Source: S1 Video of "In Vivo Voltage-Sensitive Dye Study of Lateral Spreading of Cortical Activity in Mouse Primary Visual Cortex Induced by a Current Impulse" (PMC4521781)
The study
The authors stain the exposed right visual cortex of urethane-anaesthetised adult C57BL/6 mice with the dye RH1691, deliver a single brief current pulse through a glass microelectrode in layer II/III of primary visual cortex (V1), 250 µm deep, and image the population response from above.

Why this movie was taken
It compares two pulse strengths in the same animal, 25 µA (left) and 50 µA (right). Each panel is an average of 12 trials, with recordings made without stimulation subtracted. Colour shows relative fluorescence change (ΔF/F, %): green is about zero, yellow to red is an increase (mainly subthreshold depolarisation of superficial neurons), cyan to blue a decrease. The colour ranges differ: ±0.2% left, ±0.5% right. The printed time is the delay after stimulation, from 0 to 139 ms; acquisition was 1 ms per frame. Scale bar 1 mm. The stimulation site and area borders are not labelled in the first and last frames.

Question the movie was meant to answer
Where and when does the cortical signal change after a single pulse in V1, and does this depend on current strength?

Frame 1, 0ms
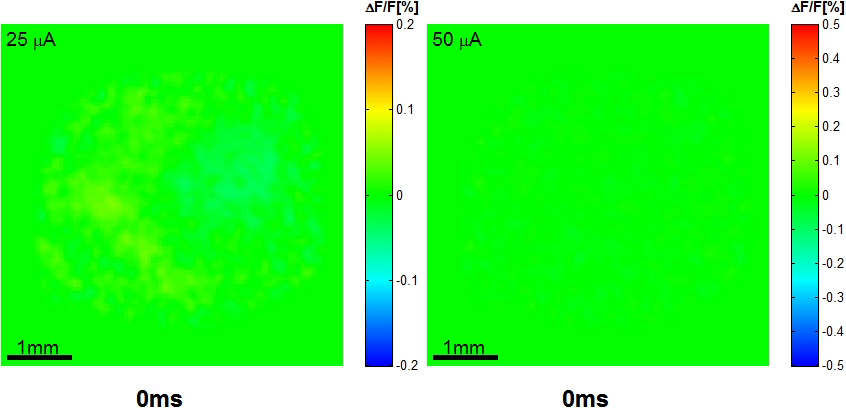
The system is the superficial network of mouse V1 and the higher visual areas around it. Layer II/III pyramidal cells excite one another through local and horizontal axons and project to neighbouring areas, which project back, while GABAergic interneurons, recruited by the same inputs, restrain that excitation. RH1691 sits in the cell membranes and reports summed voltage, mostly synaptic potentials in upper-layer dendrites, so a rise means net depolarisation of a population rather than spikes in single cells. The current pulse should directly excite axons and some somata near the electrode tip, and synapses then carry the response outward. Comparing 25 with 50 µA asks whether recruiting more elements changes only the size of the response, or also its spread, timing and the balance of excitation and inhibition.

At 0 ms the cortex shows no recognisable evoked response: neither panel has a focal depolarisation. The 25 µA map carries broad, weak patches of opposite sign, within about ±0.05%, probably spontaneous urethane-state fluctuations or slow drift left after averaging and subtraction. The 50 µA map is nearly flat, but its 2.5-fold wider scale would mute similar patches, so this is not evidence of a quieter cortex. These patches set the background against which weak later responses must be judged.

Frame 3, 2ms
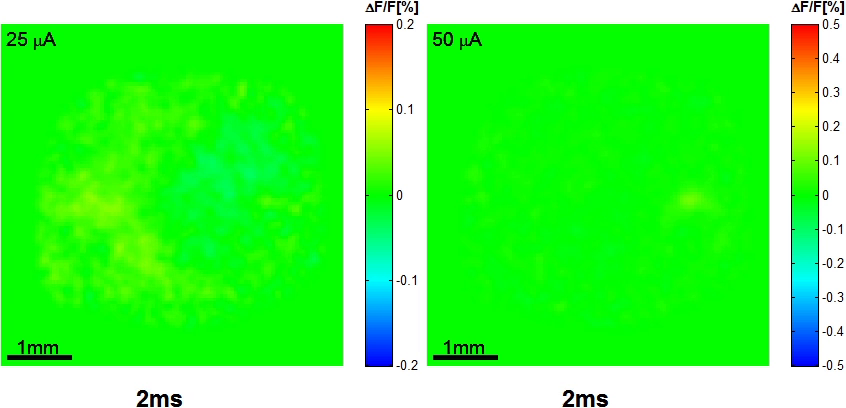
Neurons in one small patch of cortex have begun to depolarise together, the first recognisable evoked response, and they do so at both strengths. With 50 µA the patch is barely hinted at by 1 ms; by 2 ms its core, under half a millimetre across, reaches roughly 0.1% with a fainter skirt around it, while the rest of the cortex stays near baseline. It probably marks the V1 tissue around the electrode tip, though the site is unlabelled. At this latency, the signal probably combines directly triggered spikes in axons and somata with the first monosynaptic EPSPs in nearby layer II/III dendrites; the dye cannot separate them. There has been little time for relayed activity to reach other areas.

With 25 µA, the same site is easy to miss because it starts about 0.025% below zero, inside a broad negative patch. Measured against its own level at 0 ms it has already risen by about 0.045%, more than any distant tissue and a little under half the 50 µA rise. The weaker pulse therefore excites the same neurons with no detectable extra delay, though successive frames share some temporal smoothing, so onset is uncertain by about 1 ms.

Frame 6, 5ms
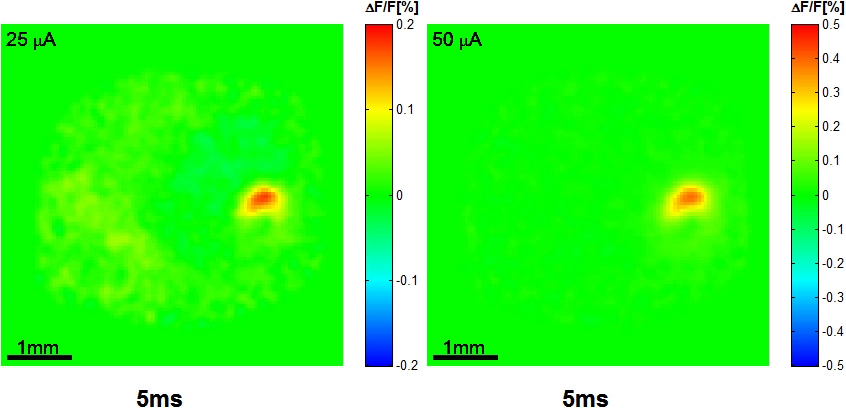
Neurons around the stimulation site are now depolarising steeply at both strengths, as local excitatory synapses probably add EPSPs to the directly triggered activity. With 25 µA, the focus stands clear of its background from 3 ms and climbs to roughly 0.17% by 5 ms; with 50 µA, the same site reaches about 0.4%. The panels look alike only because their scales differ: the stronger pulse gives a response a little over twice as large, probably by recruiting more axons and somata. Both rise along the same time course.

Both cores keep nearly the same position and compact, slightly elongated shape, so doubling the current has mainly scaled the response so far. A weak depolarised skirt extends several tenths of a millimetre, mostly to one side, consistent with conduction along horizontal axons and uneven local connectivity. No separate distant focus or evoked hyperpolarisation is visible; the negative patch at 25 µA predates the pulse response.

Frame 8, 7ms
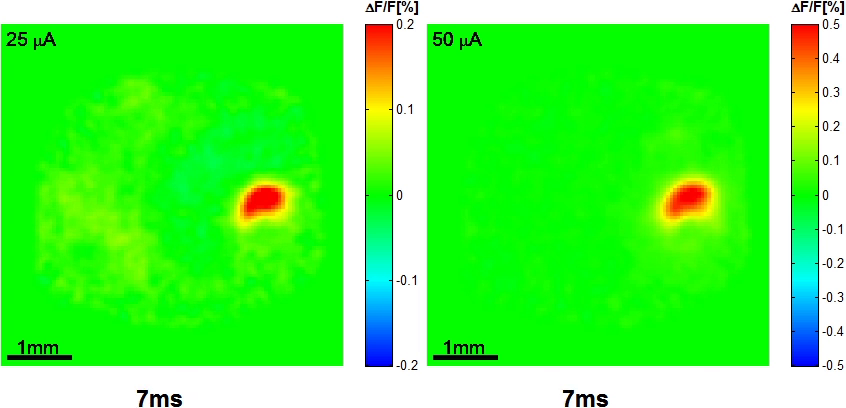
Neurons at the stimulation site are still depolarising, and excitation is recruiting a wider ring of cortex. With 50 µA the core climbs from about 0.4% to 0.5% or more. With 25 µA it passes the 0.2% display limit, so the ratio of the two peaks can no longer be read. The strongly depolarised zone lengthens toward the same side at both strengths, probably as horizontal and recurrent axons add EPSPs there. Its concave edge also matches, suggesting a fixed cause such as uneven connections or local shading by a vessel or the electrode.

With 50 µA, weak depolarisation now surrounds much of the core, and a faint patch below 0.1% appears about 1 mm away, beyond the edge opposite the earlier skirt. This may be the first longer-range, monosynaptic excitation, perhaps of a higher visual area, but it is only just emerging. No counterpart is clear at 25 µA, where a proportionally smaller response could be lost in the background. Neither map shows a new evoked decrease, though inhibitory synapses may already be active beneath the net depolarisation.

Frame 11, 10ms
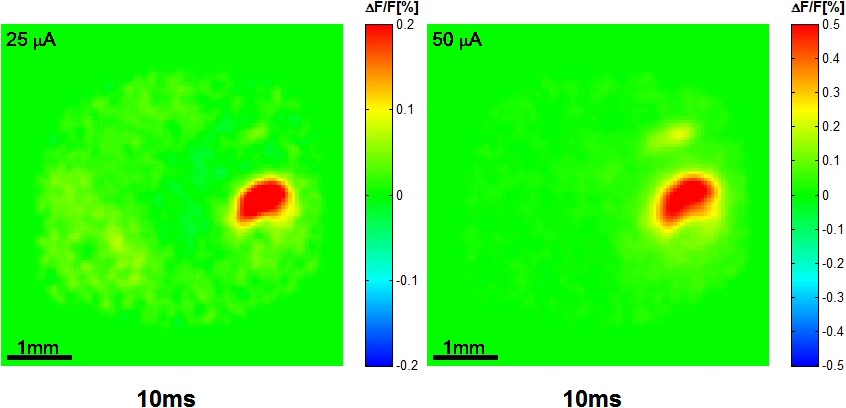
Activity has now reached a second, separate population of neurons. With 50 µA, the faint patch about 1 mm from the core strengthens every millisecond to above 0.2% and becomes elongated, with a weaker tail. Cortex between it and the core stays much less depolarised, so a smoothly decaying lateral spread does not explain it. V1 axons crossing the gap and ending in a denser field, probably in a higher visual area, fit better; a patchy horizontal target within V1 remains possible. Its lag of roughly 5 ms behind the core suits slow, thin axons plus a synapse. In other mice given the same kind of layer II/III pulse, a site matching the lateromedial area responded at about 8 ms, about 1.1 mm from the V1 site (PMC4751260), close to what is seen here.

With 25 µA, a small focus of about 0.05% appears at the matching site by 9-10 ms. Its position supports the same pathway weakly recruited, but its later appearance may only reflect detection against the receding negative background.

Both cores continue to widen, consistent with recurrent excitation, but their peaks are clipped. No evoked decrease is visible.

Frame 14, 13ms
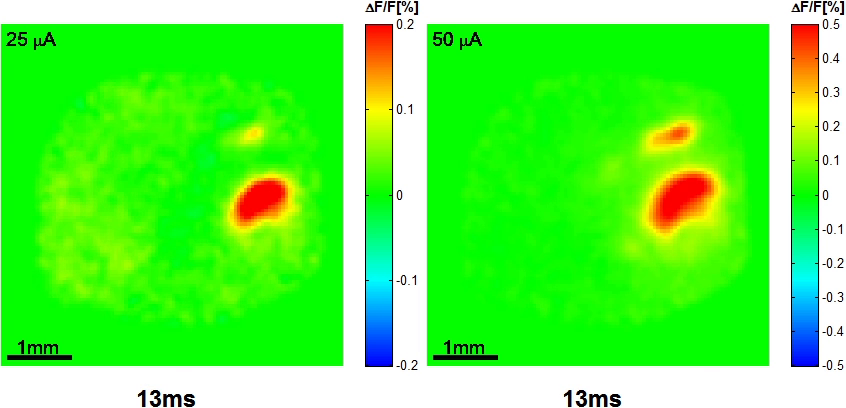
Neurons in the second population are now depolarising strongly, so the stimulated site is delivering substantial synaptic drive to tissue about 1 mm away. With 50 µA, this focus climbs steadily from just above 0.2% to about 0.4%, and its weaker tail strengthens too. With 25 µA, the matching focus roughly doubles to about 0.11%. The shared position and rise now make it convincing that the weaker pulse recruits the same pathway, with fewer active inputs. The rise probably reflects EPSPs summing from axons that arrive at different times, plus recurrent excitation within the target.

With 50 µA, two fainter patches of about 0.1% also emerge, each a little over 1 mm from the core but in different directions. They strengthen over successive milliseconds, so they are unlikely to be flicker. V1 axons diverging to several higher visual areas could explain them, as could patchy horizontal targets. No clear counterparts stand out from the background at 25 µA.

The core is no longer simply growing. Its flank facing the second focus still gains depolarisation with 50 µA, but tissue beside the onset site, on the concave edge, has turned down at both strengths, with 50 µA from about 0.42% to 0.39%. The balance at the stimulated site is therefore already tipping, although no signal drops below baseline.

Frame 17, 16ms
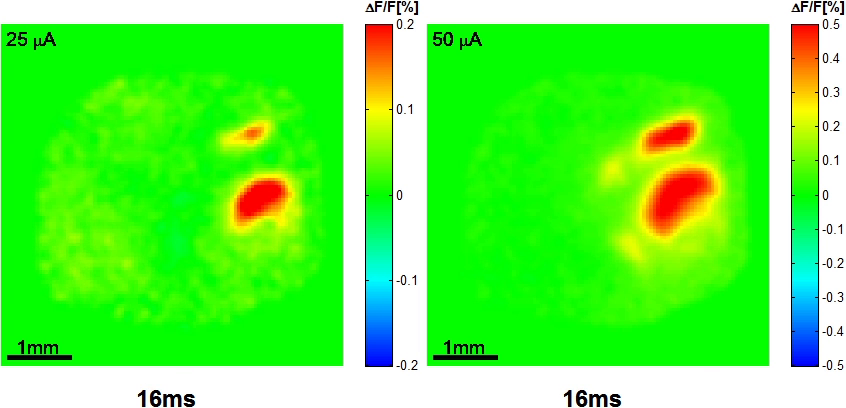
The remote populations are still gaining excitation while the stimulated site has begun to lose it. With 50 µA, the point where the response began left the display limit at about 12-13 ms and has fallen to about 0.45%, and tissue beside it on the concave edge drops from 0.39% to 0.33%. The clipped zone keeps its size only because the flank facing the second focus is still climbing to 0.49%. With 25 µA, the clipped zone shrinks too. Fast GABAergic inhibition is the likely brake: in a companion recording of this study, blocking GABA-A receptors with gabazine leaves the first rise intact but, from about 11-13 ms, lets depolarisation beside the stimulated site keep growing. Depression or fading drive may contribute.

With 50 µA, the second focus climbs from about 0.4% to the display limit, and its weaker tail catches up, so one elongated band of cortex is now strongly depolarised. The two fainter patches roughly double, to about 0.2%. Each grows in place and stays separated from the core by less depolarised tissue, which supports diverging V1 axons with discrete targets, probably several higher visual areas, over a wave sweeping outward.

With 25 µA, the second focus rises more slowly, to about 0.16%, and its tail reaches roughly 0.1%. The fainter patches reach only 0.02-0.03%, close to the background. No decrease below baseline is clear.

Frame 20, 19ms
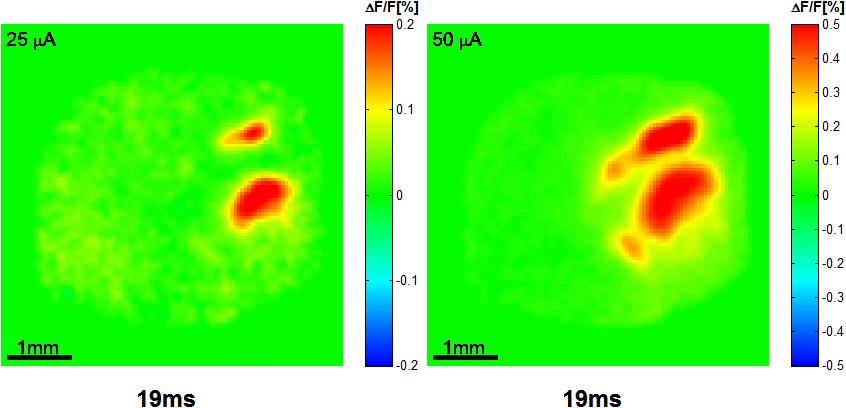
The excited network is growing at its outlying targets while its centre shifts towards them. With 50 µA, the two weaker patches climb steadily from about 0.2% to 0.3% or slightly more, still at fixed positions. One is now joined to the second focus by a bridge of tissue at about 0.3%, probably as overlapping V1 terminals and local axons in the targets depolarise the cortex between them. The other stays separate, as expected of a discrete projection field. The core's clipped zone widens slightly, but only on the side facing the second focus; the point where the response began eases further, to about 0.43%. Excitation and local restraint are thus acting together on different parts of one core.

With 25 µA, the second focus reaches nearly 0.2%, while the core's clipped zone keeps shrinking, by about a sixth in 3 ms. Both weaker patches are now emerging at about 0.04-0.05%, only 0.02-0.03% above the tissue around them, so the same pathways are probably engaged. They are seven- to ninefold weaker than with 50 µA, whereas the core differs little more than twofold. This favours current-dependent recruitment over simple scaling: the stronger pulse may engage additional projection axons, or bring recurrent target circuits past threshold. Neither map shows a clear evoked decrease below baseline.

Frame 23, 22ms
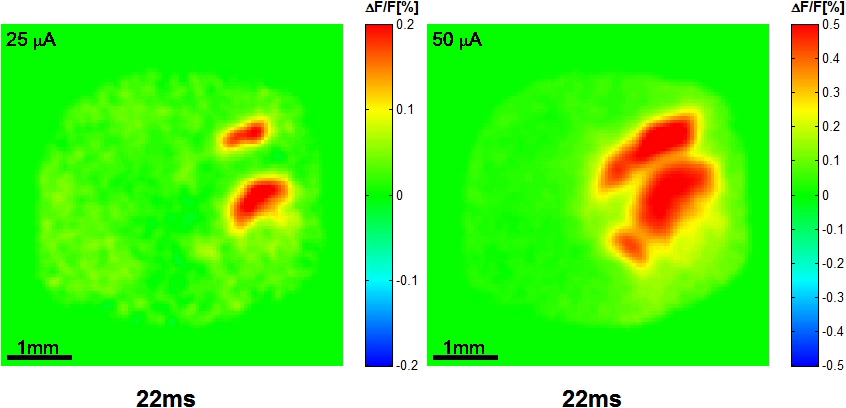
Both cores keep losing depolarisation around the onset site while the remote targets still gain it. With 25 µA, the clipped core zone shrinks further, mainly along its concave edge, and the onset site itself slips below 0.2%, yet the second focus lengthens as its tail climbs from about 0.11% to 0.15%. With 50 µA, the onset site eases to about 0.41%, while the core's flank facing the targets stays clipped and that clipped zone still enlarges. The loss is thus centred on the tissue excited first, as expected if fast GABAergic inhibition or synaptic depression builds up where drive began; no drop below baseline singles out inhibition.

With 50 µA, the two weaker patches climb from about 0.3% to above 0.4%. One has nearly fused with the second focus, and tissue between the other patch and the core reaches about 0.35%, so converging inputs and local axons now probably blur their separation.

With 25 µA, the two faint counterparts stand at about 0.06% and 0.04%, against about 0.02% around them. These pathways are probably recruited, but disproportionately weakly.

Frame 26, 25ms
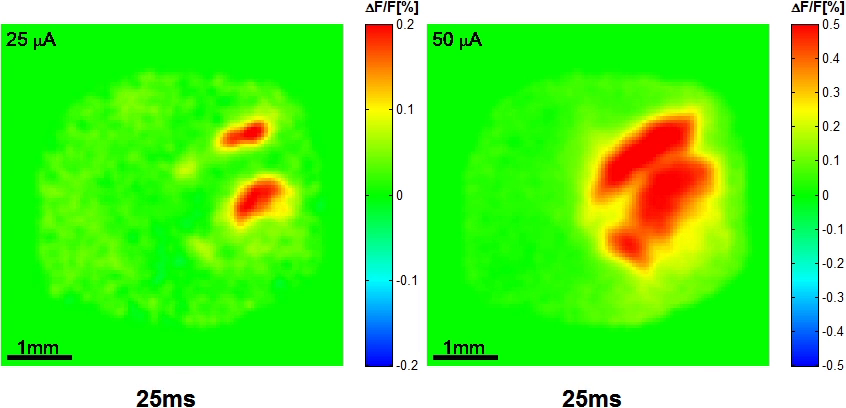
With 50 µA, excitation is still moving outward from the site that launched it. The onset site eases to about 0.39%, roughly a fifth below its plateau, while the core's flank facing the second focus stays at the display limit, so the clipped core zone is shifting rather than shrinking. The fused band reaches the display limit along most of its length, and the separate weaker patch climbs from about 0.42% to 0.47%. The targets' later rise probably reflects delayed V1 input plus their own recurrent excitation. Feedback to V1 may also be active, but it is evidently not enough to restore the onset site.

With 25 µA, the core keeps shrinking and the second focus holds near 0.2%. Both faint targets now persist at about 0.07%, so the weaker pulse engages both weaker pathways, at roughly a seventh of their 50 µA response. That favours nonlinear recruitment over their absence. A few specks near −0.04% remain too weak to call evoked inhibition.

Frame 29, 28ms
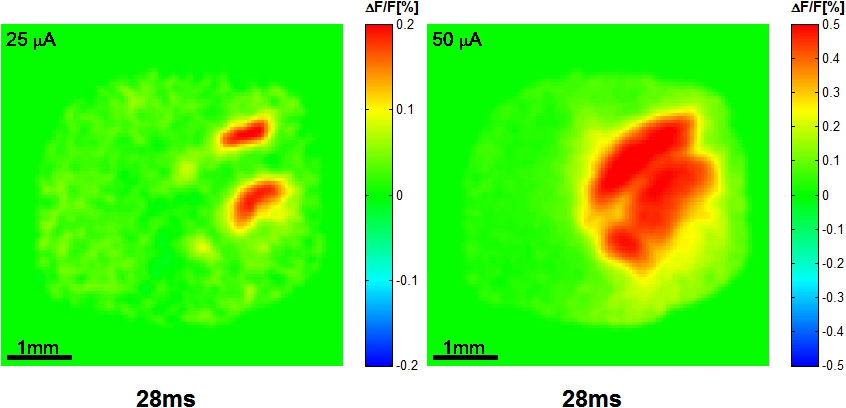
The whole stimulated core is now losing depolarisation at both strengths while its targets hold or gain it, so the outlying populations have become more strongly excited than the site that drove them. With 50 µA, the decline that began around the onset site now reaches the flank facing the targets: the clipped remnant halves in area, most of the core lies at about 0.43-0.47%, and the onset site is at 0.38%. The fused band stays clipped and broadens slightly. With 25 µA, the core drops to about 0.17-0.18%, while the second focus stays near 0.2%. The targets probably outlast the core through later-arriving input and their own recurrent excitation. The core's decline is gradual, as expected if inhibition or synaptic depression is outweighing its remaining excitation.

The onset-site ratio between currents is about 2.3, close to its early value, and the second focus, near the 50 µA limit, differs by a similar 2.4. The two weaker targets still differ about sixfold. Nonlinearity therefore seems to lie mainly in those weaker targets. With 50 µA, the separate patch levels off near 0.48%, while tissue between it and the band rises from about 0.26% to 0.33%, further blurring the gap. No decrease below baseline is visible.

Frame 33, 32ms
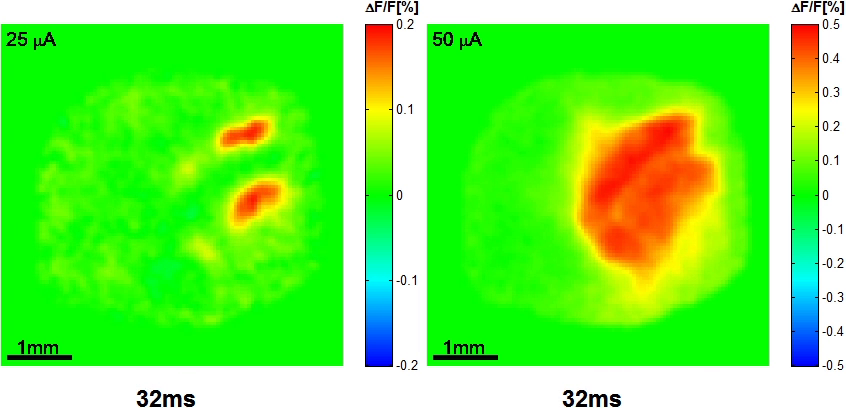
With 50 µA, the target populations have now passed their own peak, more than 10 ms after the onset site did, while the tissue around them is still gaining excitation. The fused band falls from the display limit to about 0.45-0.47%, the separate patch eases to about 0.43%, and the core falls to 0.36-0.42%. Meanwhile, the gap between patch and band climbs from about 0.33% to 0.39%, and the outer skirt strengthens beside the band. Discrete foci are therefore merging into one plateau, probably because slower horizontal and recurrent axons still add EPSPs in weakly driven tissue, while inhibition, synaptic depression or fading input lowers the peaks.

With 25 µA, the second focus also slips below its limit and narrows in the middle, and the core keeps fading, but no comparable filling-in occurs. This extends the current-dependent nonlinearity from the weaker targets to late spread. A weak negative patch near one faint target persists and enlarges slightly, with specks near −0.04% but an average of only about −0.02%. It could be early net inhibition, but remains close to background.

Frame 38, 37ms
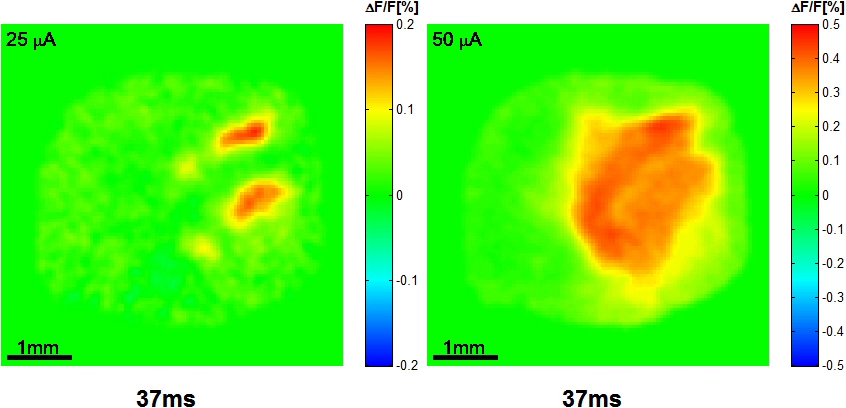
With 50 µA, the excited network is now losing depolarisation almost everywhere, but the stimulated core and its flank remain weaker than the targets, so activity forms an arc around a weaker centre. From 32 to 37 ms, the core falls steadily from about 0.36-0.42% to 0.33-0.37%, the fused band to about 0.4-0.44%, and the separate patch to about 0.37%, while the gap between patch and band no longer stands out. This slow, smooth fall suggests that residual recurrent EPSPs are fading against inhibition and synaptic depression. The weak outer skirt still creeps outward beside the band, so late lateral excitation has not fully ended.

With 25 µA, the core and second focus fade to about 0.15% and 0.17%, yet the two faint targets sharpen to about 0.08-0.09%. They now differ from 50 µA by roughly four- to fivefold, down from about sevenfold at 25 ms, so part of the earlier difference was slower recruitment under weak drive. The negative patch persists without deepening, so evoked inhibition remains unproven.

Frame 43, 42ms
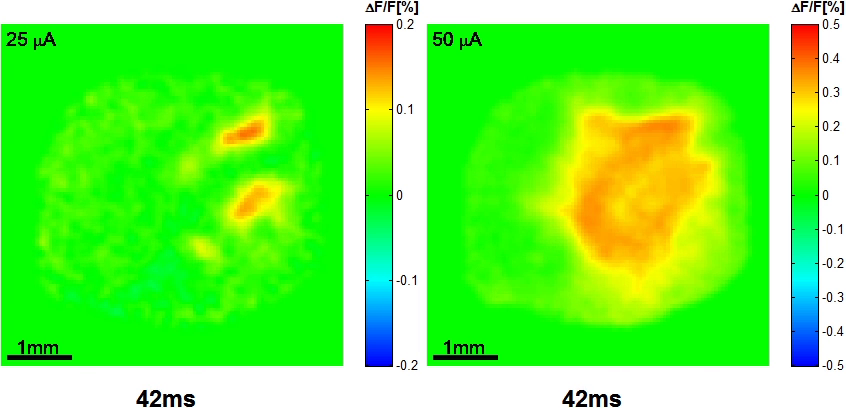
The excited network keeps repolarising at both strengths, and activity is evening out as the strongest sites lose most. With 50 µA, the fused band falls to about 0.35%, the separate patch to roughly 0.32%, and the core to just under 0.3%, with small pockets near 0.25%, so the arc around a weaker centre persists but flattens. Fading recurrent EPSPs against inhibition and synaptic depression remain the likeliest cause. Yet a narrow tongue of weak depolarisation beyond the band strengthens steadily to almost 0.2%, probably carried by slow horizontal axons from the targets themselves.

With 25 µA, the core and second focus ease to about 0.13% and 0.15%, and the faint targets fade too, so their late gain was brief. The negative territory, still only about −0.04%, now widens outside one faint target and appears beside the core. This growth over successive milliseconds makes weak net inhibition more plausible, though returning slow drift could look similar. With 50 µA, the same tissue stays positive, so any inhibition there would be masked by excitation.

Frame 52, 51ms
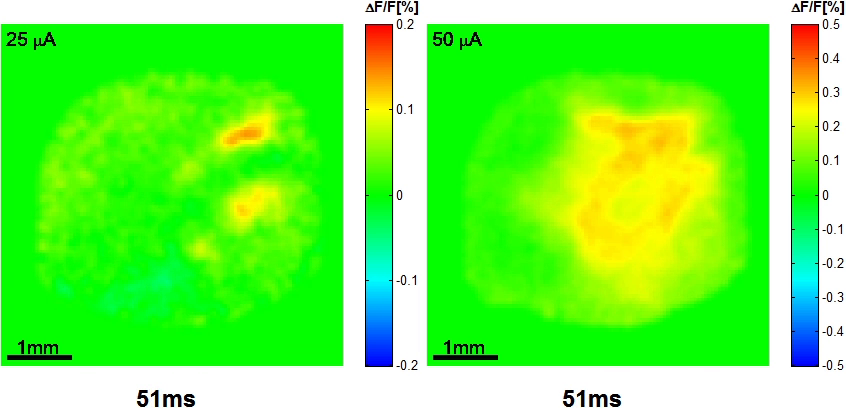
With 50 µA, the network keeps repolarising smoothly, and a hollow within it is emptying ahead of its rim. The fused band falls from about 0.35% to just under 0.3%, while most of the rim settles near 0.25%. The small pockets merge into one elongated trough of about 0.22%. It lies about 0.7 mm from the onset site, on the side facing the targets, so the arc's weak centre is probably the core's flank rather than the core itself. Local inhibition is the best-supported cause: in a companion recording of this study, gabazine raises the signal by about 0.7% at this latency in a disc whose centre lies about 0.5 mm from the onset site, while distant cortex barely changes. Another companion recording is described by the authors as suppression of V1 that leaves it in contrast with V2, so the rim here may be higher visual cortex and the hollow V1. Synaptic depression may add to it, and the trough stays above baseline. The weak tongue beyond the band has begun to fade, so lateral excitation is ending too.

With 25 µA, the second focus and core fall more slowly, to about 0.13% and 0.1%, and one faint target fades slightly. The negative patch becomes continuous and reaches about −0.04%. It remains too weak, and lies too far from the core (about 2 mm), to distinguish surround inhibition from slow drift.

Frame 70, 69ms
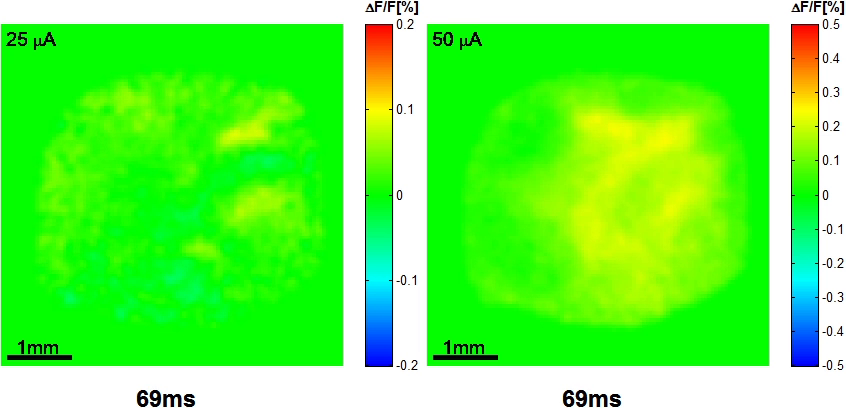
With 25 µA, the last excitation is fading and the cortex around it is slipping slightly below zero. From about 57 ms, cortex between the core and second focus dips, and a weaker extension appears along the core's flank towards the faint targets, reaching about −0.02 to −0.03% by 69 ms. This tissue already stood at about −0.025% and −0.01% when the pulse was given, so it has so far only returned to its starting level. The dip follows the response's geometry because the response had lifted it; GABAergic inhibition or loss of ongoing drive is possible but not yet required. The distant negative patch is patchier. Meanwhile, the core falls to 0.06%, the second focus to about 0.08%, and one faint target lingers near 0.05%.

With 50 µA, the network keeps repolarising: the fused band falls to about 0.22-0.23% and the rim to about 0.2%. The trough falls at least as fast, to about 0.16%, and stands out a little more from its surround. Its stronger local restraint, probably GABA-A inhibition as the gabazine recording suggests, is therefore still acting.

